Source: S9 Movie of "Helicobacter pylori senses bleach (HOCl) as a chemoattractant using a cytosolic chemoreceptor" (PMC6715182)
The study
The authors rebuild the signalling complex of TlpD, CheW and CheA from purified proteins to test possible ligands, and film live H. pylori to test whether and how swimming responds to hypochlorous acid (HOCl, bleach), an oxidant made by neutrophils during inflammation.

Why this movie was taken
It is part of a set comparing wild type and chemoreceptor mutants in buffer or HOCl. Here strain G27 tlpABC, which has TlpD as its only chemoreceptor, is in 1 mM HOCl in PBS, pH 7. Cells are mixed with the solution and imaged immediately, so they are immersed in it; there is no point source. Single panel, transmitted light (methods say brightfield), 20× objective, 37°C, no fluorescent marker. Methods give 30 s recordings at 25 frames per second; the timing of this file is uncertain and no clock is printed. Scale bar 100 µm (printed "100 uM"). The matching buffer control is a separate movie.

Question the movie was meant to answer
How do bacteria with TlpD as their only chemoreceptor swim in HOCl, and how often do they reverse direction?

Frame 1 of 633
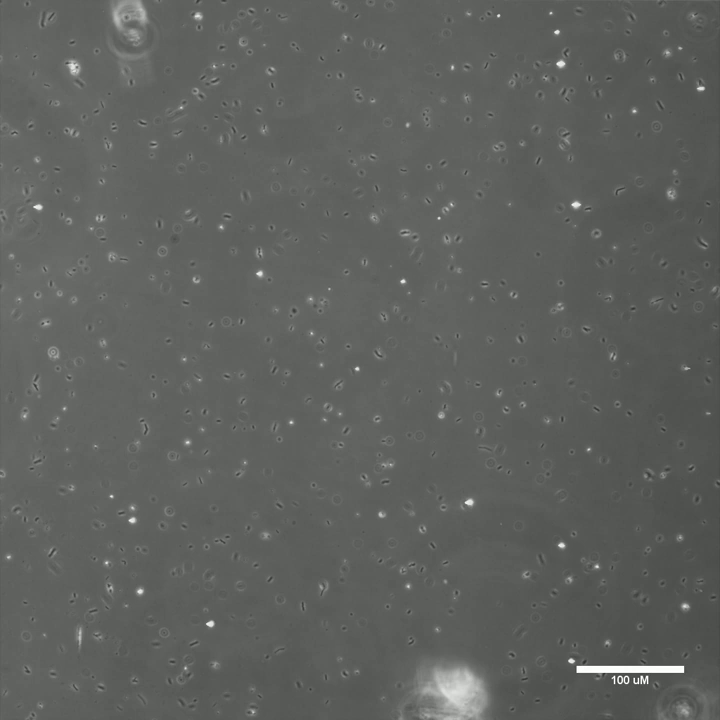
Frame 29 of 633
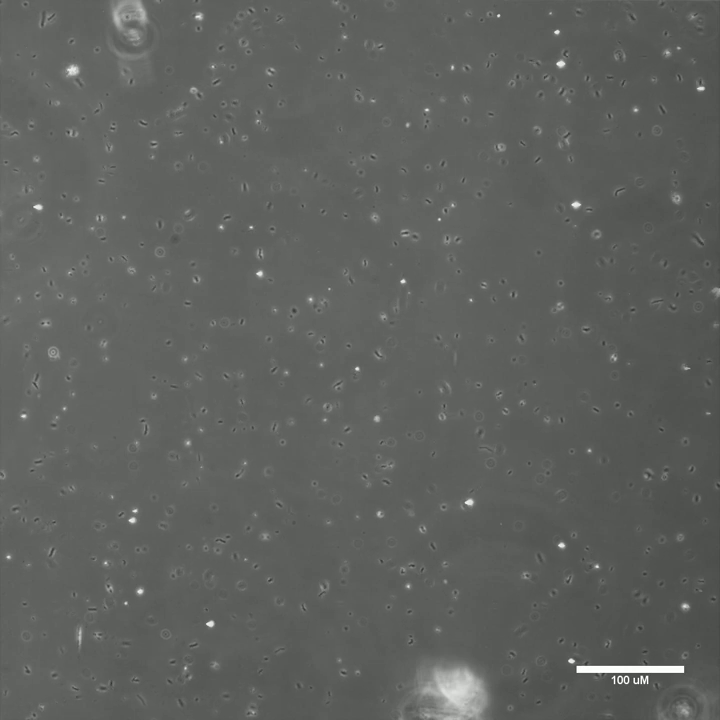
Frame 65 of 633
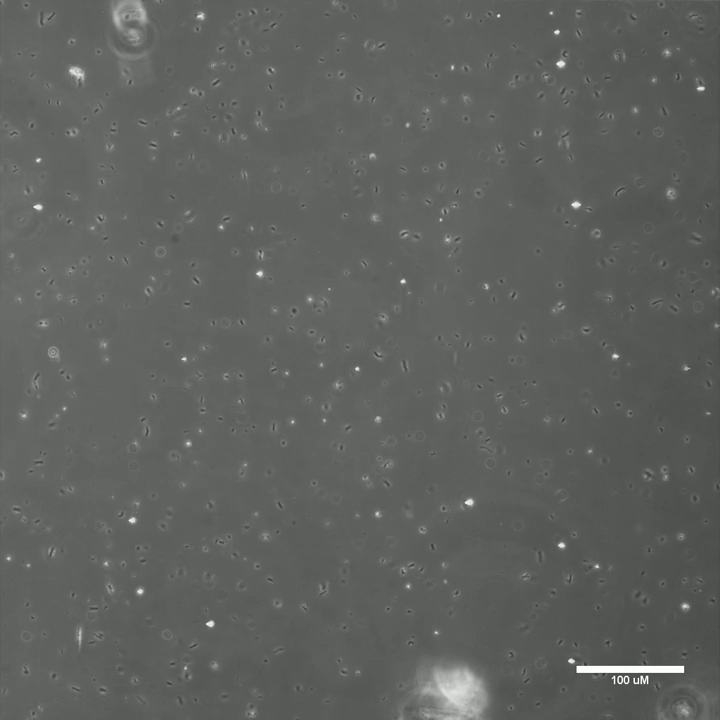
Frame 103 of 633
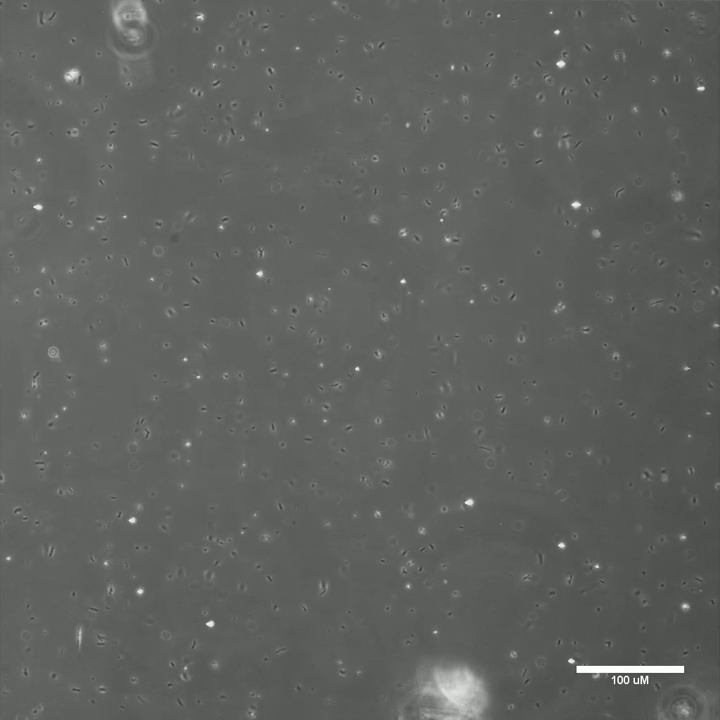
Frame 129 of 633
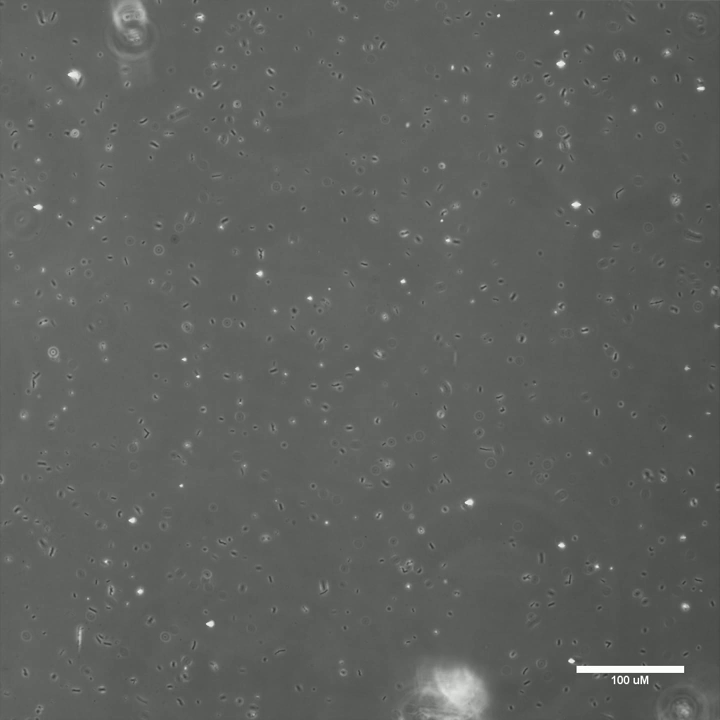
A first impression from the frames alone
Many of the remaining reversals in HOCl occur beside resident cells. Seen: the notes record turn-backs at or near stationary bodies around frames 103, 187, 237, 289, 509 and 591, plus back-and-forth steps beside a resident in 291-333. If this exceeds chance, some residual reversals may be triggered by contact or by hydrodynamic or mechanical load on polar motors, not by spontaneous CheY-P switching. Inference: the reversal rate left in HOCl could then contain a contact component, and the signalling-dependent drop relative to buffer could be larger than counted. The dense residents make chance proximity likely, and events next to a landmark are easier to notice. The low count in the cheA mutant argues that contact alone, without CheA, rarely causes retracing.

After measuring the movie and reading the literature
Most turn-backs happen away from neighbouring cells
In this bleach movie 18 of 26 bacterial turn-backs happened beyond touching range of any stationary cell; the other 8 are one to three times what chance predicts depending on how chance is calculated, so bumping explains at most a minority and perhaps none.

First, what went against my reading. The question is whether the turn-backs that TlpD-only bacteria still make in bleach are set off by stationary cells. Compared with other points on the same swimming paths, 8 of 26 reversals within 10 px (about 9 um) of a stationary object is more than expected: 2.8 to 3.7, p from 0.001 to 0.015. The replicate videos needed to settle this are not available.

Other comparisons do not reject chance. Sliding the map of stationary cells gives 6.2 expected (p = 0.295). Artificial reversals planted at random places score within 10 px 22% of the time, giving p = 0.20. The lean disappears at 8 px (2 events) and at 12 px (9 events), although 10 px is where planted contact reversals mostly fall. With smoothed positions the median distance at reversals equals that elsewhere, 16.0 and 16.2 px.

What is plainly seen is that most turns are not beside anything: 18 of 26 tips are 10 px or more from the nearest detected stationary object, many in open fluid. Planted contact reversals would score within 10 px in about 85% of recovered cases, and are recovered nearly as often as open ones (34 and 39 of 50). A majority contact component is therefore unlikely; my share estimate is 14-23%, upper bound near one half.

It does not repeat. The same strain in buffer gave 16 of 80 within 10 px (13.8 expected), wild type in buffer 16 of 104 (17.3), tlpD in bleach 1 of 19 (1.5), cheA in bleach 2 of 26 (4.2). The last two include some circling cells. Approaches by cheA cells rarely led to a counted reversal (0 of 47, 1 of 83), but this movie's own rate is only about 1 in 48, so that comparison says little about a need for CheA.

The paper scores reversals geometrically, uses cheA as a false-positive rate, and reports 1.47 falling to 0.63 per second for this strain. What I read has no spatial test. Contact-linked reversal is known in jammed E. coli; only species and pathway would be new, and neither is shown.

Verdict, for this one movie: turn-backs confirmed; 'many beside residents' not established; contact as trigger cannot be told for a minority. Cause is untested, since neither motors nor CheY-P are visible. Limits: 26 events in 21 tracks, every second frame, flat view, many uncorrected tests.

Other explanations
1. A minority of these reversals is contact-triggered. For: 8/26 within 10 px against 2.8-3.7 same-track; about four look like contact by eye. Against: no excess at 8 or 12 px, none in 4 other movies, shift and planting nulls not rejected. My estimate of the share is 14-23%, with an upper bound near one half (inference). Probability about 0.22.
2. Contact reverses cells without CheA. Against: 0 reversals within 8 px ahead in 47 head-on approaches in cheA buffer, 1 in 83 in cheA HOCl; the 0/47 only bounds the rate below about 6%, and the tlpABC HOCl rate per approach is itself about 1 in 48, so this comparison cannot separate them. Probability about 0.02.
3. Most reversals are contact-triggered but missed by the tracker. Against: planted reversals recovered 34/50 near residents and 39/50 in the open; 6 gap-bridged candidates, 1 within 8 px. Long sticking before backing out, or another focal plane, could be missed. Probability about 0.01.

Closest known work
PMC7326100 (passages opened), nearest: E. coli without CheY reverse after jamming, with no motor switch, more often at higher density; it cites Cisneros 2006 on reversal at an obstacle. Same: reversal after contact. Different: peritrichous jammed swarms, not dilute polar H. pylori. What would be left as new is only the species and a need for CheA, and neither is shown here.
PMC7834020 (passages opened): H. pylori reversals retrace the path and CheY sets rotational bias; no test of contact with stationary cells in the passages read.
PMC6715182 (source, opened): cheA turn-backs as false positives, no spatial test seen.
PMC5703839, PMC6739365 (abstract openings only): reversals out of dead ends in agar; scattering by micro-obstacles.

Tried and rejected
My first draft called this a clear null; checks, run on rechecking, found the same-track lean and I lowered the confidence. An angle-only detector gave 88 and 113 'reversals' in cheA HOCl and tlpD HOCl, many from circling cells; a retrace rule cut these to 26 and 19. A too-strict detection threshold broke tracks and was lowered. Smoothing pulls the tip back from the resident, so the 8 px power figures of a check are too optimistic and not used. Same-track pools of scorable points fall back on all tracks for 10-18 of 26 events, so the all-points pool is also given. The shift null in WT buffer is distorted by clustered cells. A check stopped before cheA buffer. S3 (WT HOCl) could not be opened after five movies. Not possible: true depth matching, full frame rate, replicate videos.

